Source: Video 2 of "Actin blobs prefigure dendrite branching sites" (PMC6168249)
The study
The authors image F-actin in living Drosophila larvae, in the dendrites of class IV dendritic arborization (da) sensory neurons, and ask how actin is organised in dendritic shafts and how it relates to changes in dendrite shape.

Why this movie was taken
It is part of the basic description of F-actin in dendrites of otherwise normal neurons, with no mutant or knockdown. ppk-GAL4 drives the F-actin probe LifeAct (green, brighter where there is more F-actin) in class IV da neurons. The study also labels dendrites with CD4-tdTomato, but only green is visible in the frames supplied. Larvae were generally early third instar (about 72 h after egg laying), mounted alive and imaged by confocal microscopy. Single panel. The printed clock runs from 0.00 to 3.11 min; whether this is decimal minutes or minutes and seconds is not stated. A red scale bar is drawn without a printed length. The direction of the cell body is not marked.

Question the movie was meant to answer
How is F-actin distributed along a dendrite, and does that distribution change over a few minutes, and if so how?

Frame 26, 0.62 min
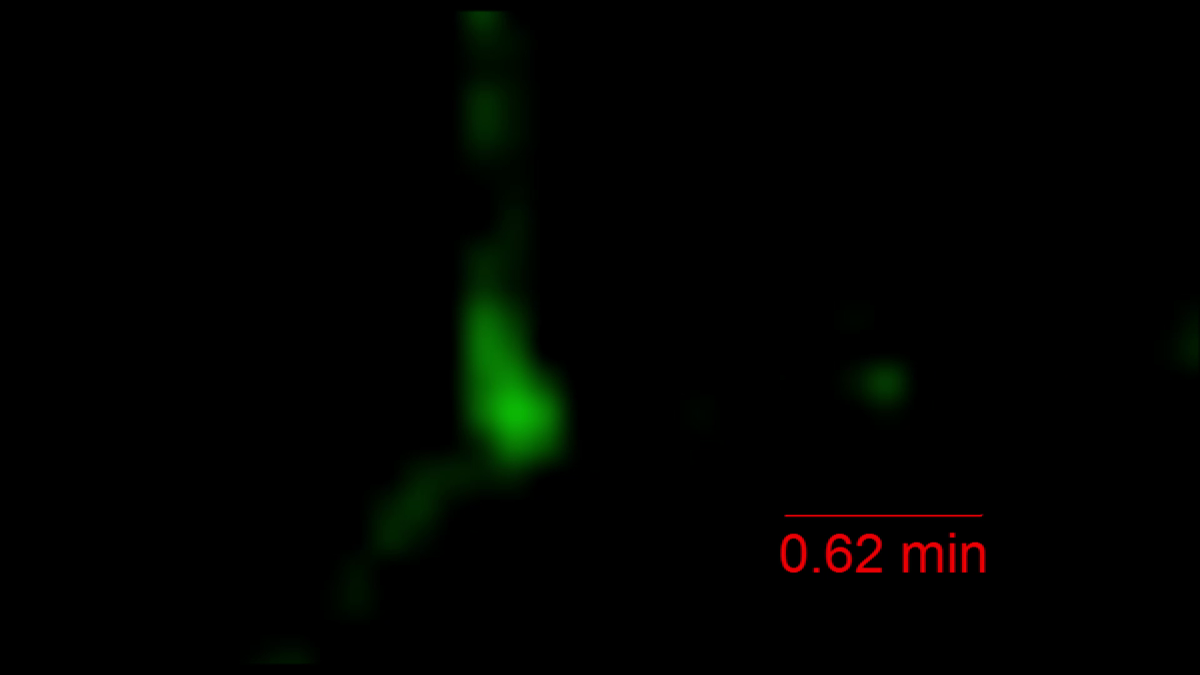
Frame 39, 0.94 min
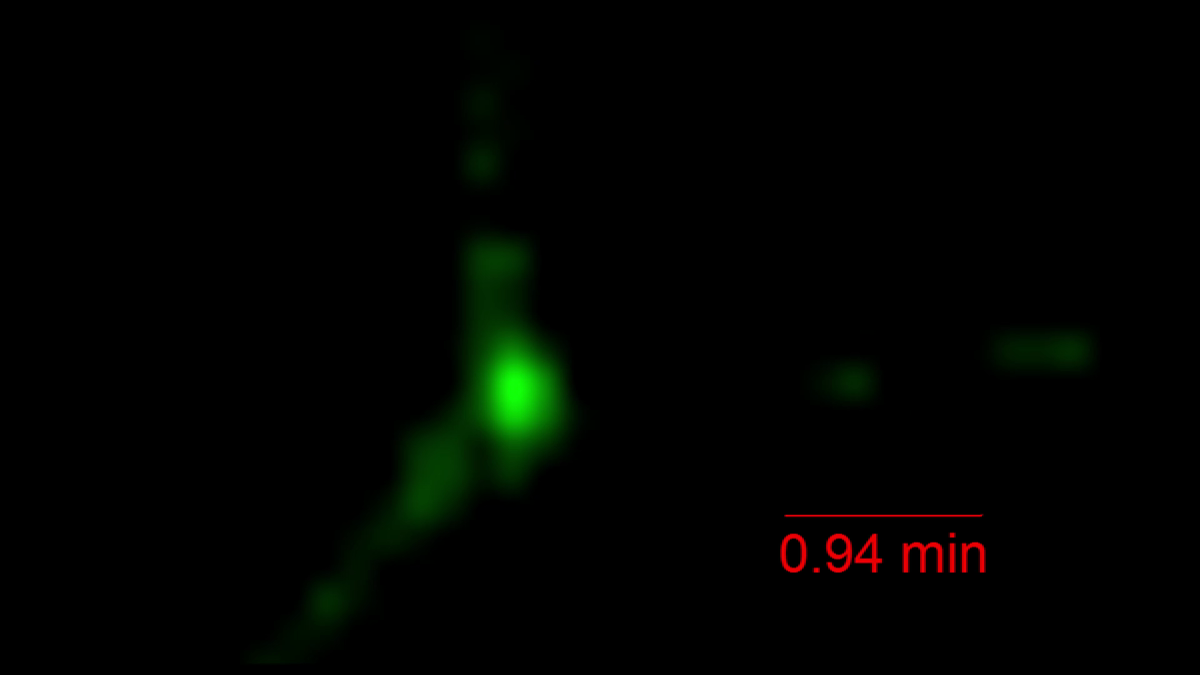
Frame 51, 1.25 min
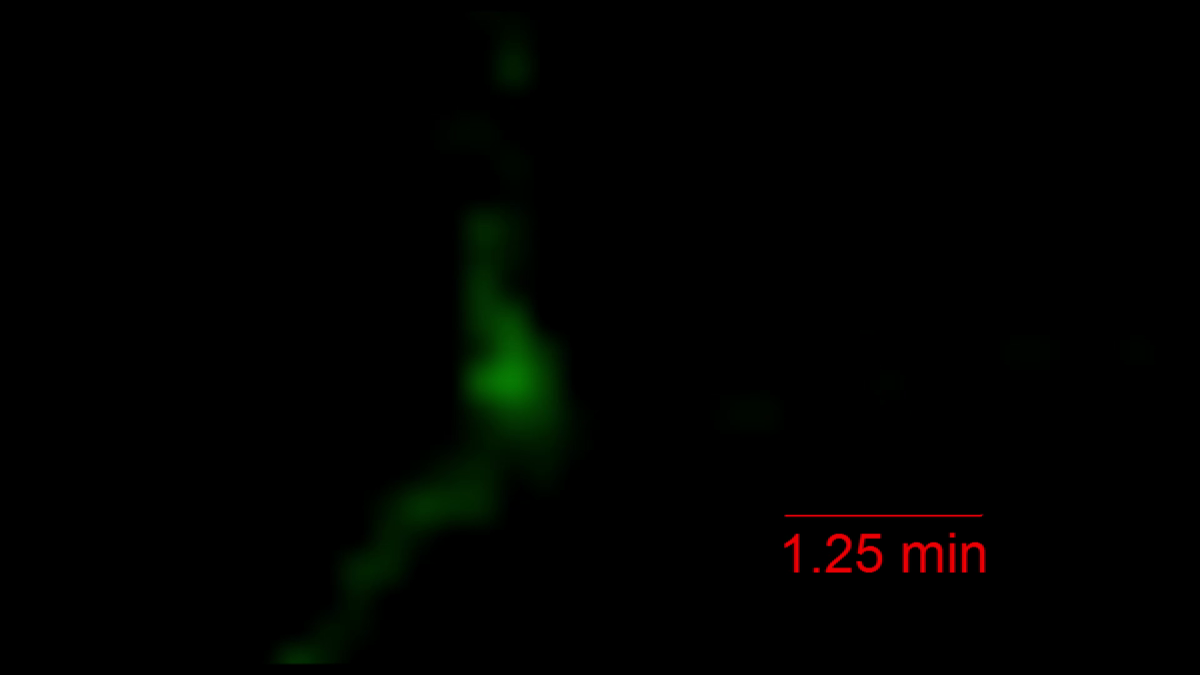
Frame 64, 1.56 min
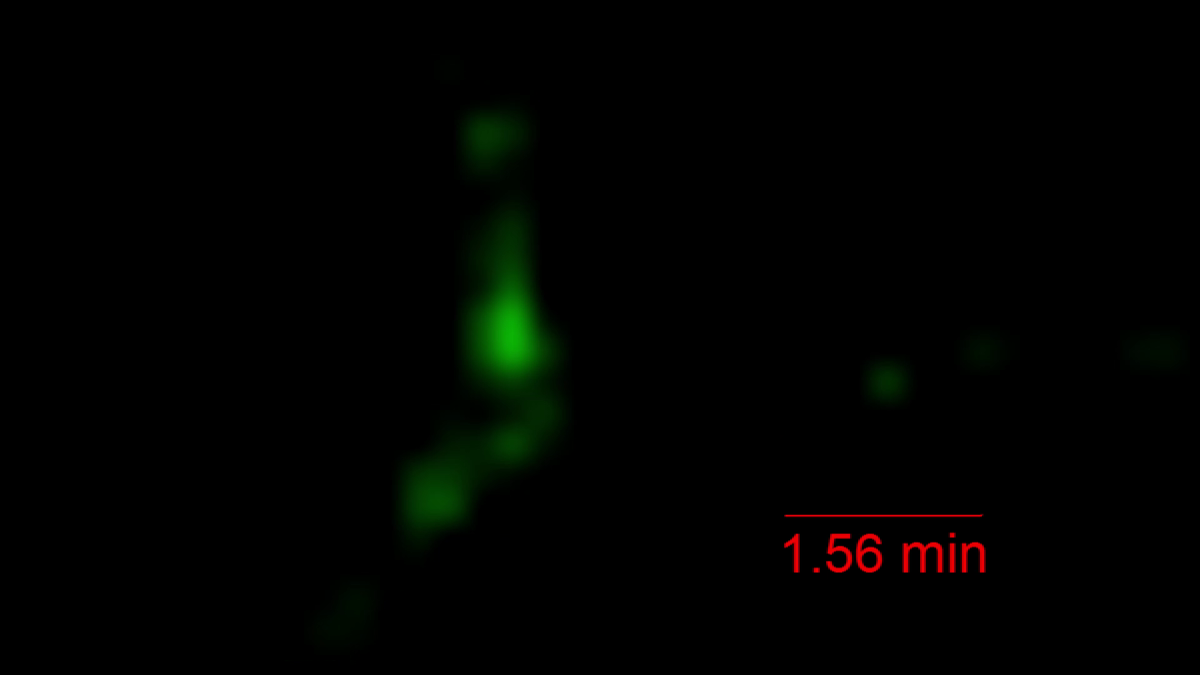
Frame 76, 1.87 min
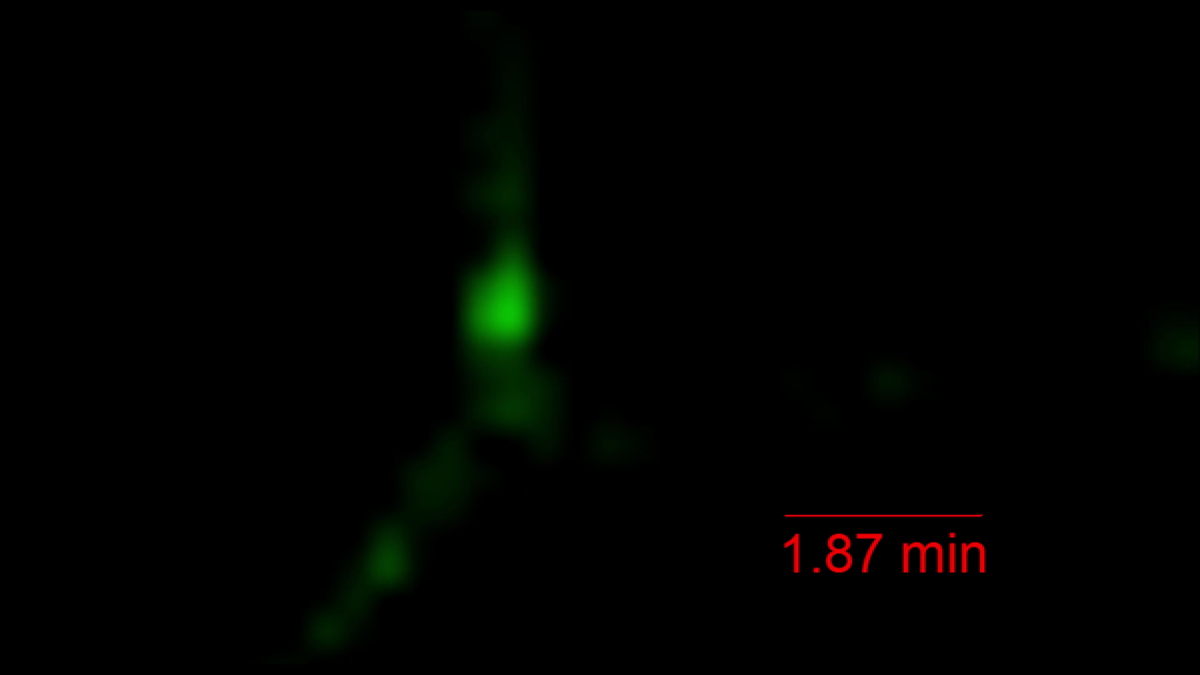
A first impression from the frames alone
The travelling F-actin patch advances by repeated stretching and condensing, somewhat like an inchworm. Seen: the patch is drawn out along its arm at 0.62, 1.25 and 2.49 min. After each stretch it re-condenses farther from the fork (0.94, then 1.56-1.87, then 2.80-3.11 min). The net movement keeps one direction. The peak moves most just after the dim, stretched state at 1.25 and very little from 2.49 to 2.80, so a near-linear average hides uneven steps. At 1.25 the rear leaves the fork while the front stays; by 3.11 both edges have shifted. Established: known motile actin patches can explain travel itself, but the background does not predict this cycle. Inference: assembly ahead of the patch may alternate with contraction or disassembly behind it. Myosin-driven compaction or a travelling polymerisation zone could both do this. About three cycles at 19 s sampling do not show regularity, and focus changes may add to the dim states.

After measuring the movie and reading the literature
Actin patch travels; inchworm steps not shown
A bright actin patch really travels along a nerve-cell dendrite and is clearly longer in two of eleven images, but neither a repeating cycle nor a rule that stretching drives the next advance could be shown.

The tests that would show a mechanism cannot be run here: there is no myosin or actin-turnover label, and this movie has no membrane channel. So the cause is untested.

What is seen is one F-actin patch leaving a fork along one dendrite arm, in eleven distinct images 19 s apart. It moves from y 425 to 243 px after 0.31 min, nearly linearly in time (R2 0.97). Travel is confirmed and already published as Fig. 1D.

The stretch-condense cycle is only partly there. The patch is clearly longer at 0.62 and 2.49 min (103 px), so two of three claimed stretches hold. At 1.25 it is 87 px, like its neighbours, and counts as stretched only at low thresholds; 2.80, called condensed, is elongated by aspect ratio. Changes amount to about one native pixel. In two of three episodes the front advances before the rear; at 1.25 both move together. Only one of three stretches precedes a large peak step. Length does not predict the next step (r = -0.22), and there is no significant period (p = 0.37, n = 11).

Other movies are mixed. None of five shows a repeated cycle. Video 4 shows one front-first advance before splitting, but it is saturated. Video 3 shows no link of length to next step (r = 0.04). Video 1, at about 3 s, has no significant period (p = 0.64) but does show length correlated with the next step (r = 0.56, n = 22), against my reading unless shared measurement error creates it. It also lasts too short a time to exclude slow cycles. Video 6 tracking failed.

I favour ordinary travel with fluctuations mostly from coarse sampling and noise (about 55%). A rigid-blob simulation matches the length scatter at an assumed 20 photons, yet underestimates step scatter and brightness changes. The neighbouring right branch dims with the patch at 1.25 and 2.49, which hints at focus, but other branches do not consistently follow, and in Video 3 blob and membrane brightness do not rise together (r = -0.35). Real irregular shape change is therefore a serious rival (about 30%); a regular inchworm is unlikely (about 5%).

The paper describes variable speed, splitting and movement as an entity, with no step analysis found. The nearest outside precedent opened, PMC5741660, shows actin waves lengthening when myosin II is blocked, in cultured neurites. What remains new is two front-first episodes in one patch, worth faster imaging but not a mechanism.

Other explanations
1. Real but irregular shape change, front first and rear later, sometimes splitting: about 30%. For: 2 episodes here; 1 in Video 4, where the front goes 181 to 243 px with the rear at 70-93, then the rear reaches 198; r = 0.56 in Video 1. Against: no link in Video 2 (r = -0.22) or Video 3 (r = 0.04, n = 9); Video 4 is saturated and its blob later divides.

2. Neighbouring actin clusters merging and separating: about 10%. For: Video 1's mover merges with another bright region; the shaft ahead is brightest at 2.49. Against: components are not resolved here.

3. Regular inchworm cycle, contractile or otherwise: about 5%. For: two front-first episodes. Against: 2, not 3, stable stretches and no significant period. Myosin is untested: sqh-RNAi and zip-RNAi leave dendrite counts normal (191, 216 against 199), which does not measure blob motion.

Focus or tilt could contribute to the dim frames but is unproved. Pure focus without travel is excluded.

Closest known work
PMC6168249 (source, opened; nearest): same blob; travel, variable speed and splitting are reported. Left over: two front-first episodes in this movie, unreplicated as a cycle.
PMC5741660 (opened, passages): hippocampal actin waves, 2-3 um/min; blebbistatin makes them longer and thinner. Same: moving actin, myosin affects shape. Differs: cultured neurites, growth-cone-like waves; no inchworm stepping in the passages read.
PMC8534399 (opened, word search): da-neuron actin review that cites the source; no such cycle in the returned passages.
PMC13400641 (abstract opening only): actin assemblies moving by directional polymerisation and disassembly; not dendritic blobs.
PMC12516318 (abstract opening only): Spire-dependent local actin burst at new c4da branches; not travel.

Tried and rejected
My first draft called the finding an artefact; withdrawn, because focus is unproved and noise does not cover the brightness changes. It also said the shaft ahead stays bright in the dim frames; wrong at 1.25.

Video 6 edge track and its correlations (blob-membrane r = 0.20, length-next step r = -0.53) are discarded: the tracker jumped between blobs and one length is 376 px. Video 3's last point, 189 px, is also doubtful as the blob fades. Video 4 at 131 s (258 px) spans two blobs. Membrane half-maximum area varies 8204-22970 px in Video 3 and 18574-55067 in Video 6, but cannot separate focus from motion or noise. Front-leads-rear lag correlation in Video 2 is 0.15, rear-leads -0.13: undecided. Video 1 front-rear increment correlation is 0.28, not the rigid co-movement a strict refutation would need. Scale bar length is not printed in the movie, so no um/min is claimed.

